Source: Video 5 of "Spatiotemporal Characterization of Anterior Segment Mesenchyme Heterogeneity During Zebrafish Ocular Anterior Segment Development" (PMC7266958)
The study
The authors use live zebrafish embryos carrying fluorescent reporters to follow neural crest and periocular mesenchyme cells, the cells that contribute to the anterior segment (front part) of the eye. They compare five reporter lines.

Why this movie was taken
It is the time-lapse for the sox10 line, sox10 being a neural crest regulator. The signal marks cells that express, or once expressed, sox10, since reporter protein persists. The caption and methods call the line sox10:RFP, other text says sox10:GFP; the frames show the signal in green on black. Embryos were anaesthetised, kept unpigmented with PTU, mounted on their side in agarose at 28°C and imaged by confocal microscope (20x). Stacks 75 µm deep, 3.5 µm steps, were taken every 10 min for 24 h and rendered in 3D. Caption: 23–47 h post fertilization. Single panel; no printed clock, scale bar or orientation label in the frames supplied. No experimental perturbation is described.

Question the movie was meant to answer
Where are the sox10 reporter cells around and over the front of the eye over time, and how do they move?

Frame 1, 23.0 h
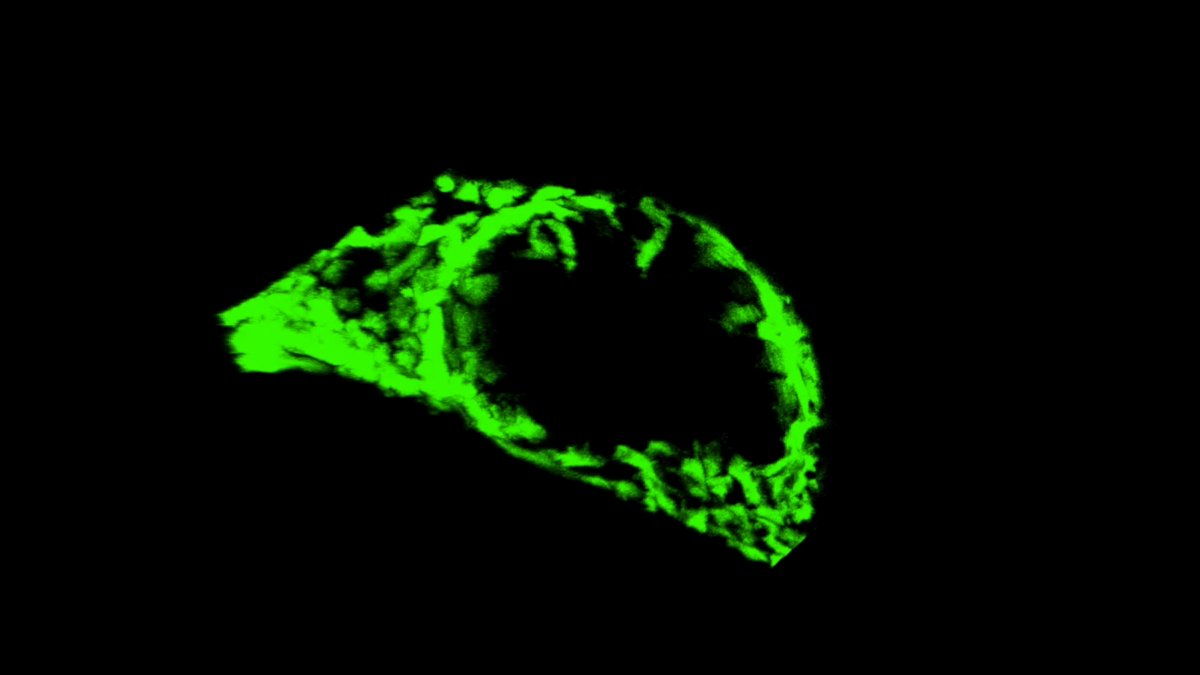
Neural crest cells have already reached and surrounded the developing eye, but have barely begun to occupy its front. In vertebrates generally, crest cells leave the dorsal neural tube, travel as mesenchyme and settle between the optic cup and the surface ectoderm. As periocular mesenchyme, they later help build the corneal stroma and endothelium, the iris stroma and the drainage tissue of the eye's angle. Sox10 helps specify crest and is normally turned down as cells take on skeletal or connective-tissue fates, so persisting reporter protein marks a cell's history as much as its current sox10 expression.

At 23 h, labelled cells form a nearly continuous, thin collar around the unlabelled optic cup and lens. They crowd into a dense mass on one side, where saturated signal hides single cells, and into a looser mesh of separate, elongated cells at the opposite lower corner. These are probably crest populations beside the eye, though without an orientation label I cannot say which is anterior. A few cells extend inward from the rim, their elongated shapes suggesting motility, while the centre is empty. The movie will test whether cells move from this collar over the front of the eye, by which routes, and in what numbers.

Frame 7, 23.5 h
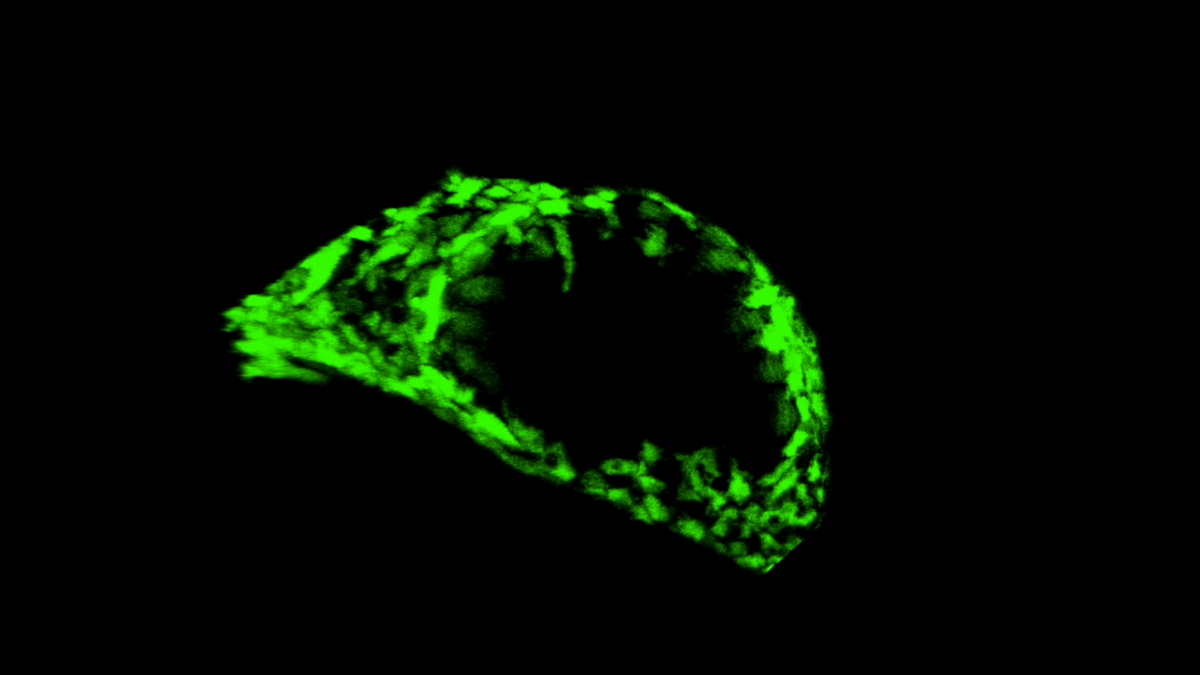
The crest cells are exchanging neighbours and changing shape within the collar, with little net advance over the eye so far. One cell on the upper rim, which began as a bent loop, has straightened and sent a thin process further toward the empty centre. Its neighbour across a gap has shortened from an elongated strand into a compact cell that looks cut off from the rim without moving clearly inward. This extending and retracting suggests individual mesenchymal cells probing the surface, probably with actin-driven protrusions, rather than a sheet advancing together. In the loose mesh at the lower corner, cells have also rearranged, many becoming shorter.

The dense mass and collar now resolve into separate cells as their signal dims. Reporter protein usually lasts for hours, so half an hour is too short to infer sox10 shutdown; cell spreading, a shift in depth or bleaching are likelier.

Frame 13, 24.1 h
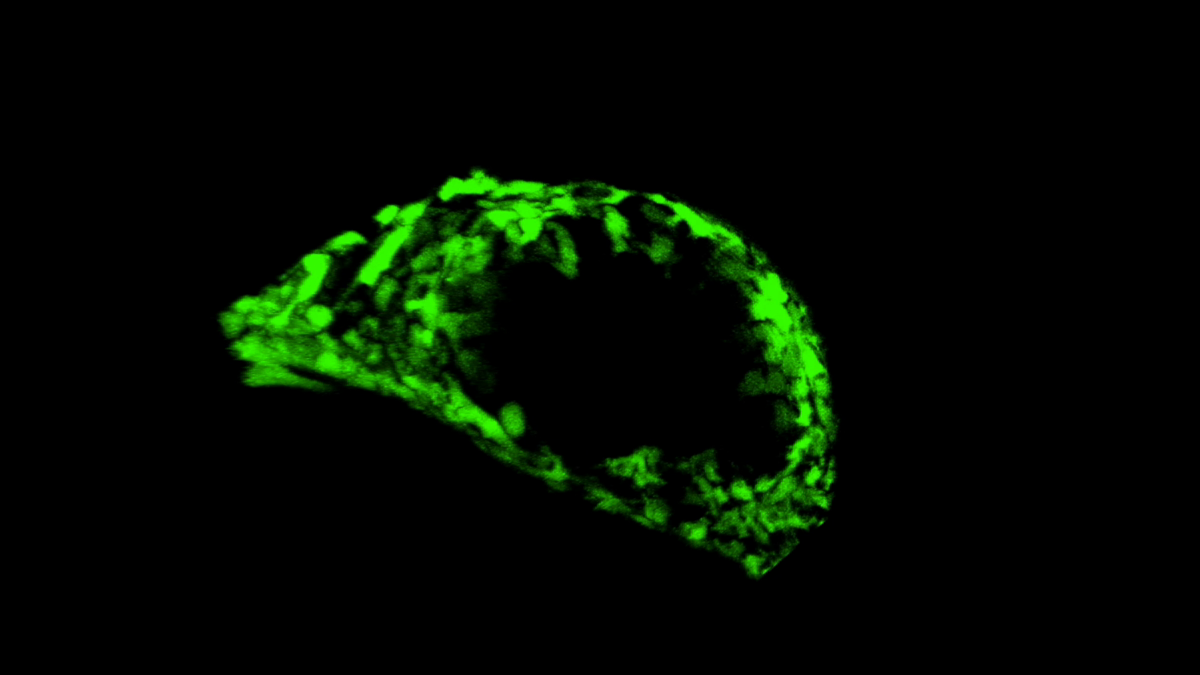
The crest cells are still probing the eye surface more than colonising it. On the upper rim, the cell that had reached furthest inward has pulled back its thin process and become shorter and thicker, while its neighbour has extended a blunt arm inward from the collar. The compact cell beyond them has barely moved. This alternation supports reversible, cell-by-cell exploration, and the central eye remains empty.

In the dense population beside the eye, a bar-shaped cell at the eye margin has contracted into a compact, branched form. Farther out, a bright spindle has appeared along the outer strand and then thickened, probably as a cell stretched or slid along its neighbours, although movement in depth could contribute.

A smooth, rounded cell now bulges inward from the lower rim, and another sits within the dense mass. Rounding could mean loosened adhesion or preparation for mitosis, but neither has visibly divided.

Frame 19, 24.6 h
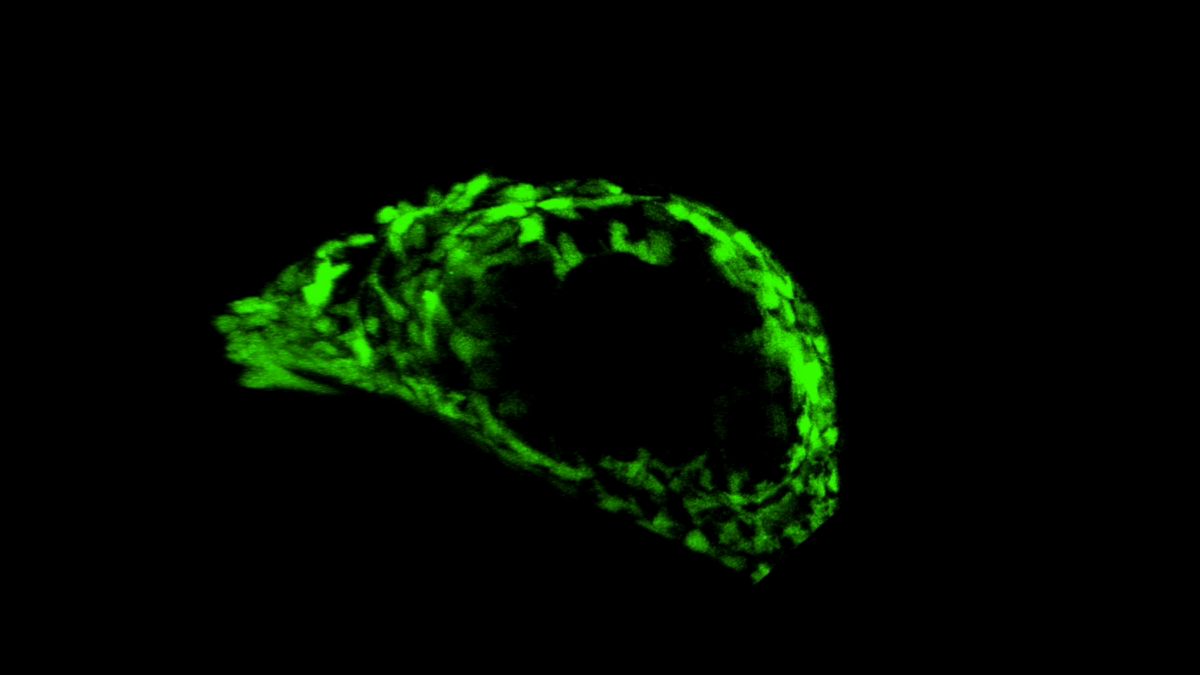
The crest cells are now making contacts as they explore, although they still have not colonised the front of the eye. On the upper rim, the cell with the blunt arm and the compact cell that looked cut off have met, closing the gap between them to form a U-shaped bridge. The neighbour nearer the dense mass has become forked. In migrating crest generally, contact can make cells retract and repolarise or hold them in loose chains; this bridge has only just formed, so either could follow.

Faster change occurs in the dense population beside the eye. The thick, bar-shaped cell first narrows into a spindle with a long tail pointing deeper into the mass, then its original site empties. A bright, thin-tailed cell appears farther along that path, possibly the same cell after pulling its body forward, but the sampling leaves its identity uncertain.

The rounded cell at the lower rim has dimmed and the one in the mass is no longer distinct. Neither leaves a clear daughter pair, so mitosis remains unsupported.

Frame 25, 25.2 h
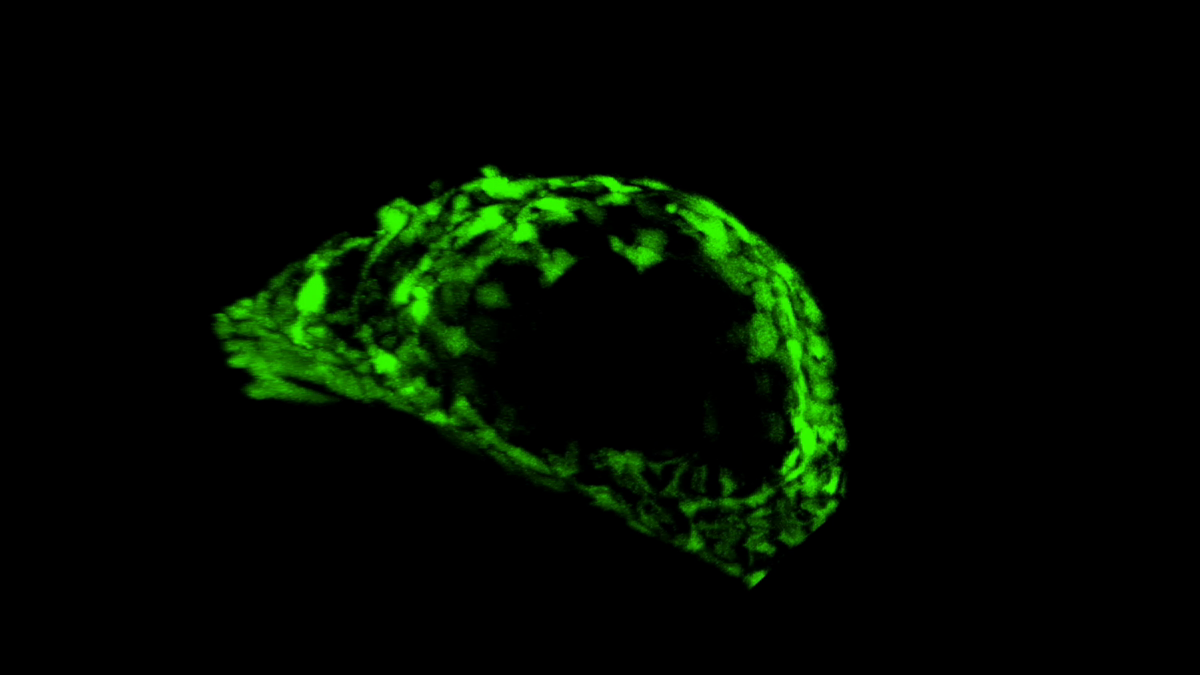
The crest cells hold the contact they made on the upper rim rather than springing apart. The two bridge cells stay joined as one arm of the U shrinks to a thin taper and the bodies bunch together. About half an hour of contact argues against quick mutual repulsion and fits temporary adhesion, although the pair has not advanced inward. The forked neighbour has thickened into a compact wedge still joined to the collar, so it has gathered its body around its leading end.

At the eye margin beside the dense mass, a rounded cell now stands out on the eye side, where there was only faint signal. It may have crept inward from the mass or risen from deeper tissue; one new cell cannot establish a route. Deeper in the mass, a bright cell first puts out two prongs away from the eye, then a similar compact cell lies closer to the eye, probably the same one. The centre remains unoccupied, so colonisation is still confined to the edges.

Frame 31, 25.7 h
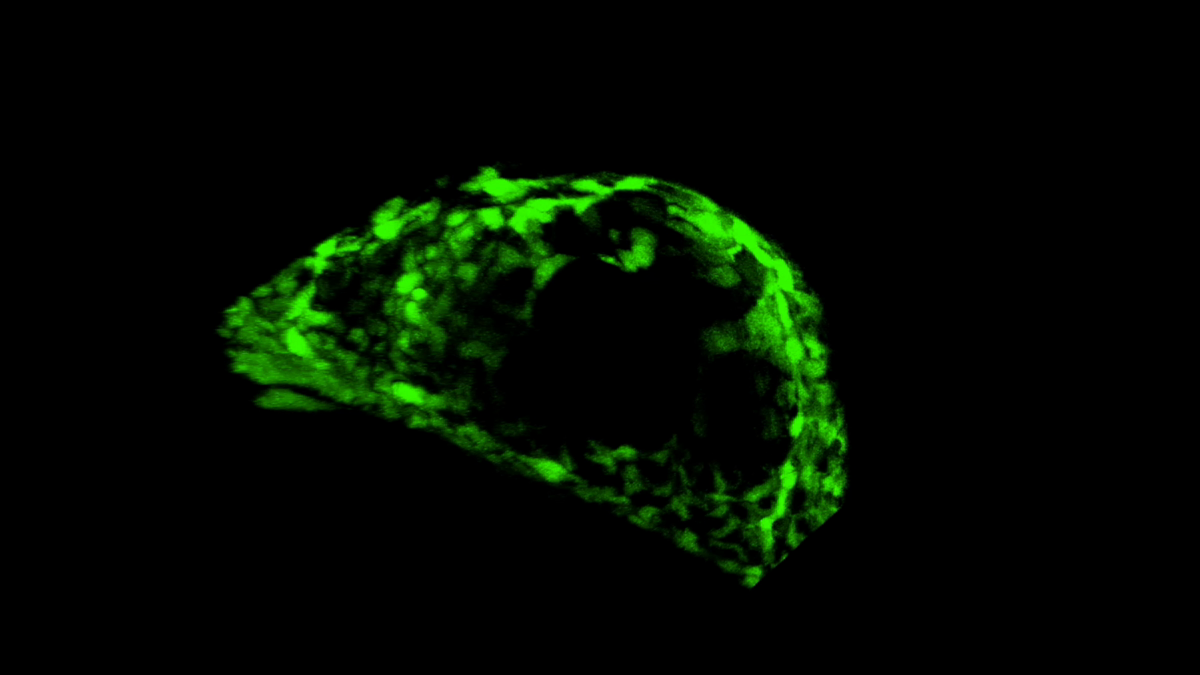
Crest cells are now edging inward from the rim opposite the dense mass, a second side of the collar to contribute. A rounded cell there has become a broad cluster, with a dimmer cell body lying nearer the empty centre. It probably crawled in from the collar, though it could have risen from deeper tissue. The bridge pair on the upper rim remains together, but one arm has shrunk to fragments while the main body has rounded up and a thin process points toward the wedge-shaped neighbour. That neighbour has stretched into a spindle toward the pair, narrowing the gap.

In the dense mass, a compact cell has given way to a long spindle along the lower margin, which then shortens, consistent with a cell stretching and hauling in its rear. Many smaller, separate bodies now show between the bright cells, suggesting loosening, though a depth shift could also expose them.

The rounded cell that had appeared on the eye side has faded, so it offers little evidence for inward colonisation.

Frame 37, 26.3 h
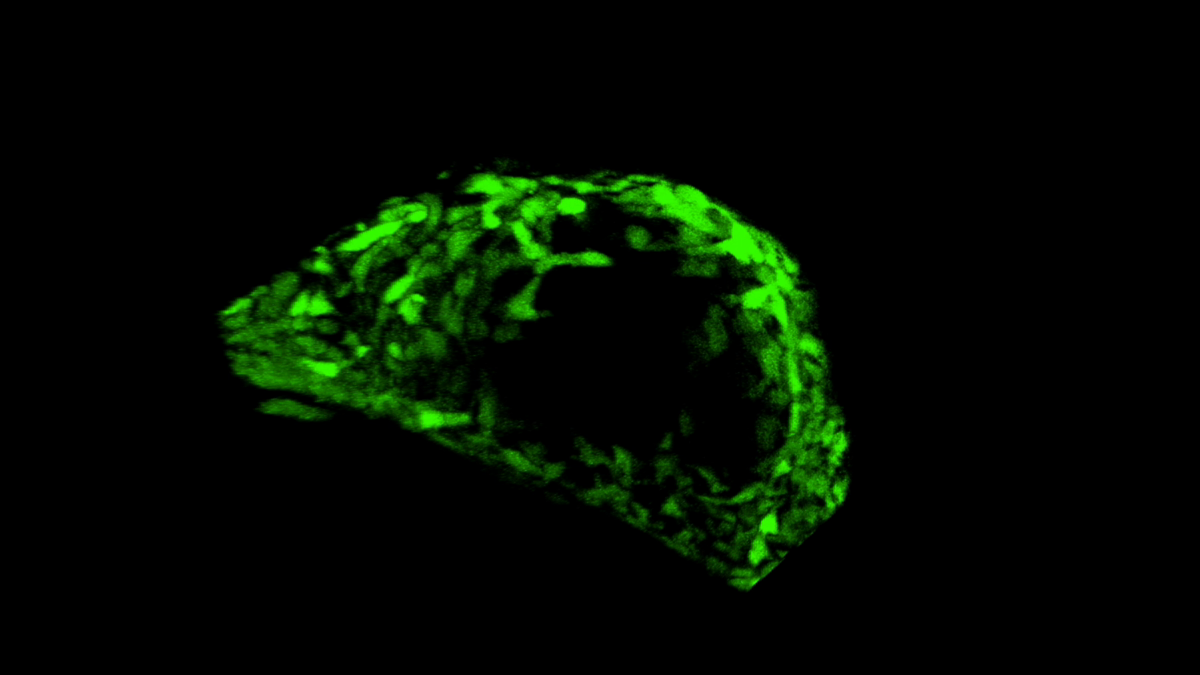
The crest cells on the upper rim are now linking along the edge of the empty centre rather than crossing it. The spindle-shaped neighbour and the thin process of the bridge pair close their gap, forming one smooth arc from the dense mass, while a dim, rounded cell stays behind. The arc follows the curved border so closely that the cells are probably using the edge of the lens or optic cup as a guide.

The link is short-lived: the arc then splits into a straight arm, still tied to the mass, and a triangular cell with a short process pointing inward. That fits transient contact followed by repolarisation, though cell identities are uncertain across the break.

On the opposite side, the dimmer cell separates from its cluster and then lengthens parallel to the rim without moving further in. This supports it being a distinct cell, but not sustained invasion. Many cells in the dense mass now look elongated, and a bright spindle on its lower margin lies closer to the eye, possibly having crawled there.

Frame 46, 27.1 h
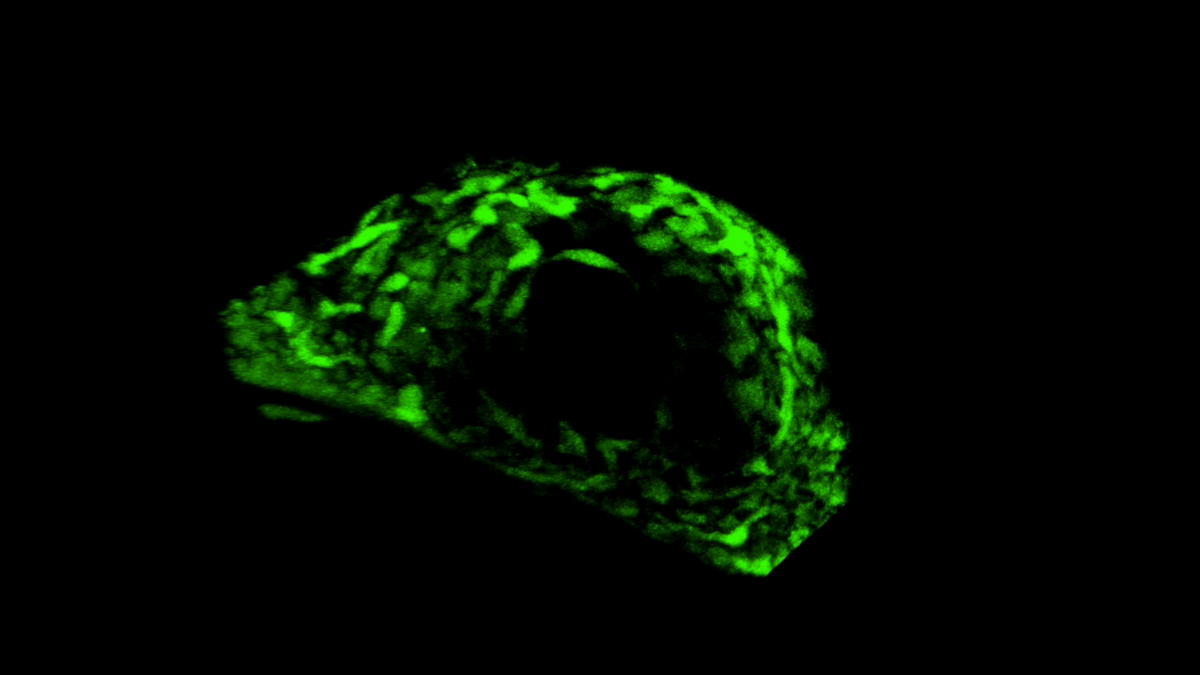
The crest cells have released one of their number along the edge of the empty centre. The straight arm at the upper rim first tapers at its inner end, then bends with the border while still joined to the cells at its base. By 27.1 h it is a spindle separated from them by a narrow gap, with a thin process ahead and a short taper behind. This suggests a motile cell extending forward and pulling its rear free, though its small advance follows the border rather than crossing the eye, strengthening the case for guidance by the lens or optic cup.

The triangular cell loses its distinct shape, and narrow, dim cells later lie near its site, so its inward process cannot be read as sustained invasion. At the lower margin of the dense mass, the spindle withdraws its eye-directed end and becomes blocky, weakening the earlier suggestion that it was advancing.

Along the lower rim, cells lengthen parallel to the border. Opposite the mass, the isolated cell is no longer distinct, and the central eye remains empty.

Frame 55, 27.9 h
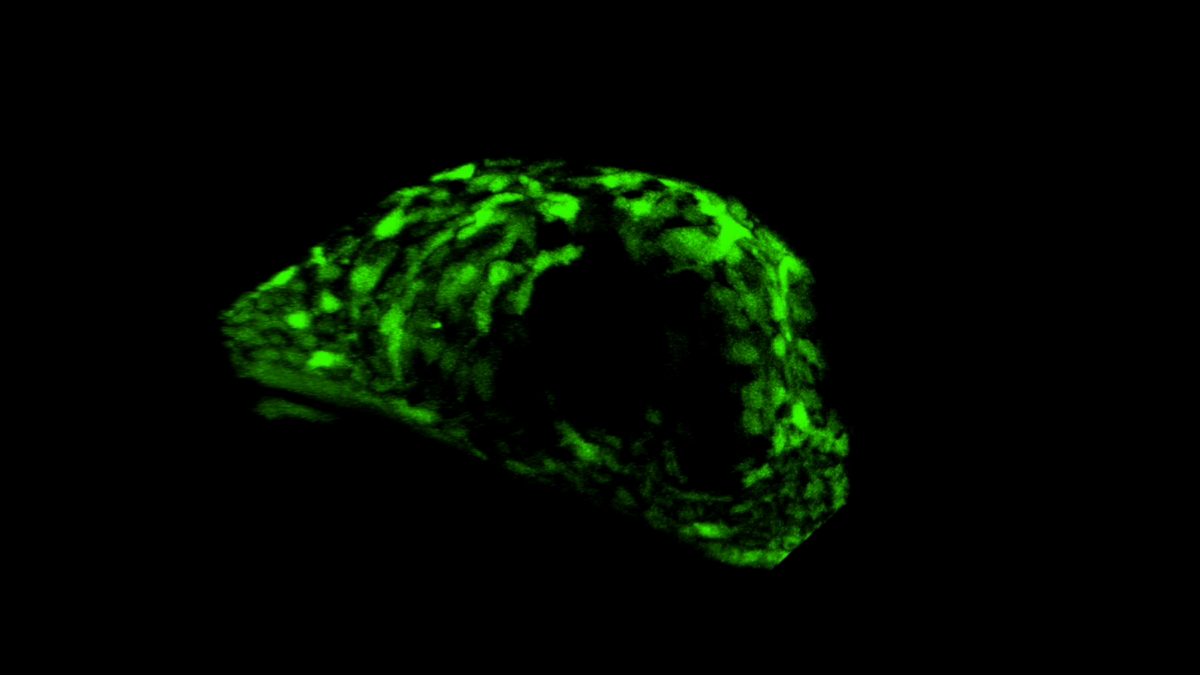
The crest cells along the upper edge of the empty centre are still reversing. The spindle that seemed to break free rejoins, stretching into a thin arc continuous with a cell trailing along the border. It then gives way to a compact, isolated wedge, and by 27.9 h a blunt arm again connects with the border cells but reaches less far than the arc did. If this is one cell, it probably extended, withdrew its front and reattached, so the release I described at 27.1 h was temporary.

The dense mass shows a broader change: many blocky cells are replaced by long, curved strands running roughly parallel to the eye margin. Shared alignment suggests cells streaming around the eye, perhaps guided by the optic cup or by neighbours, though their direction is unclear. Dim cells now occupy some of the formerly dark space between the mass and the centre, through inward spreading or a shift in depth. The centre itself remains empty.

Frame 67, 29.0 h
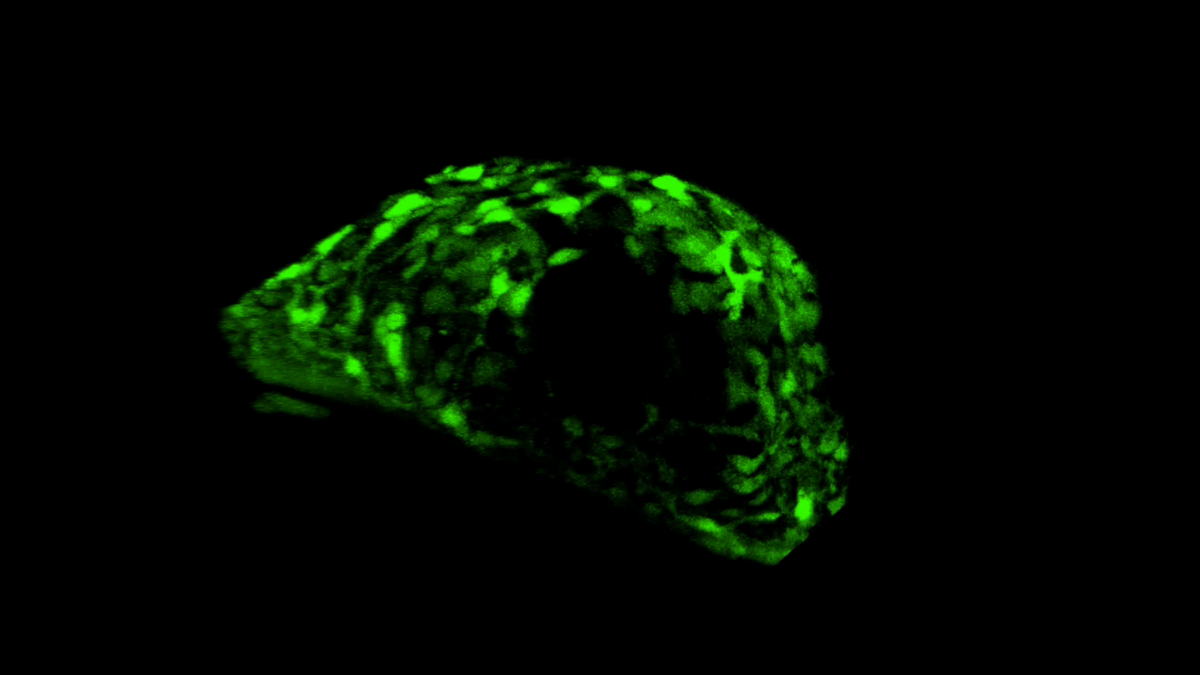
The crest cells at the lower corner opposite the dense mass are turning toward the eye's empty centre. In what was a loose mesh, several have lengthened into tapered fingers that persist from about 28.5 h, and one dim process reaches further in. This shared polarity suggests a second inward route, although most cell bodies remain at the rim. Above them, a bright compact cell has sent out branches around a dark gap, while dimmer cells reach slightly further inward, too recently to call sustained.

On the upper edge, the blunt arm thins to a neck and leaves a small spindle nearly or fully detached from the border cells. A tail put out along the border is withdrawn, so the front has gained no ground.

In the dense mass, the curved strands give way to shorter cells, but spindles along its outer edge stay aligned. At its lower margin, a cell shifts about its own length along the rim, supporting movement around the eye. The centre stays empty.

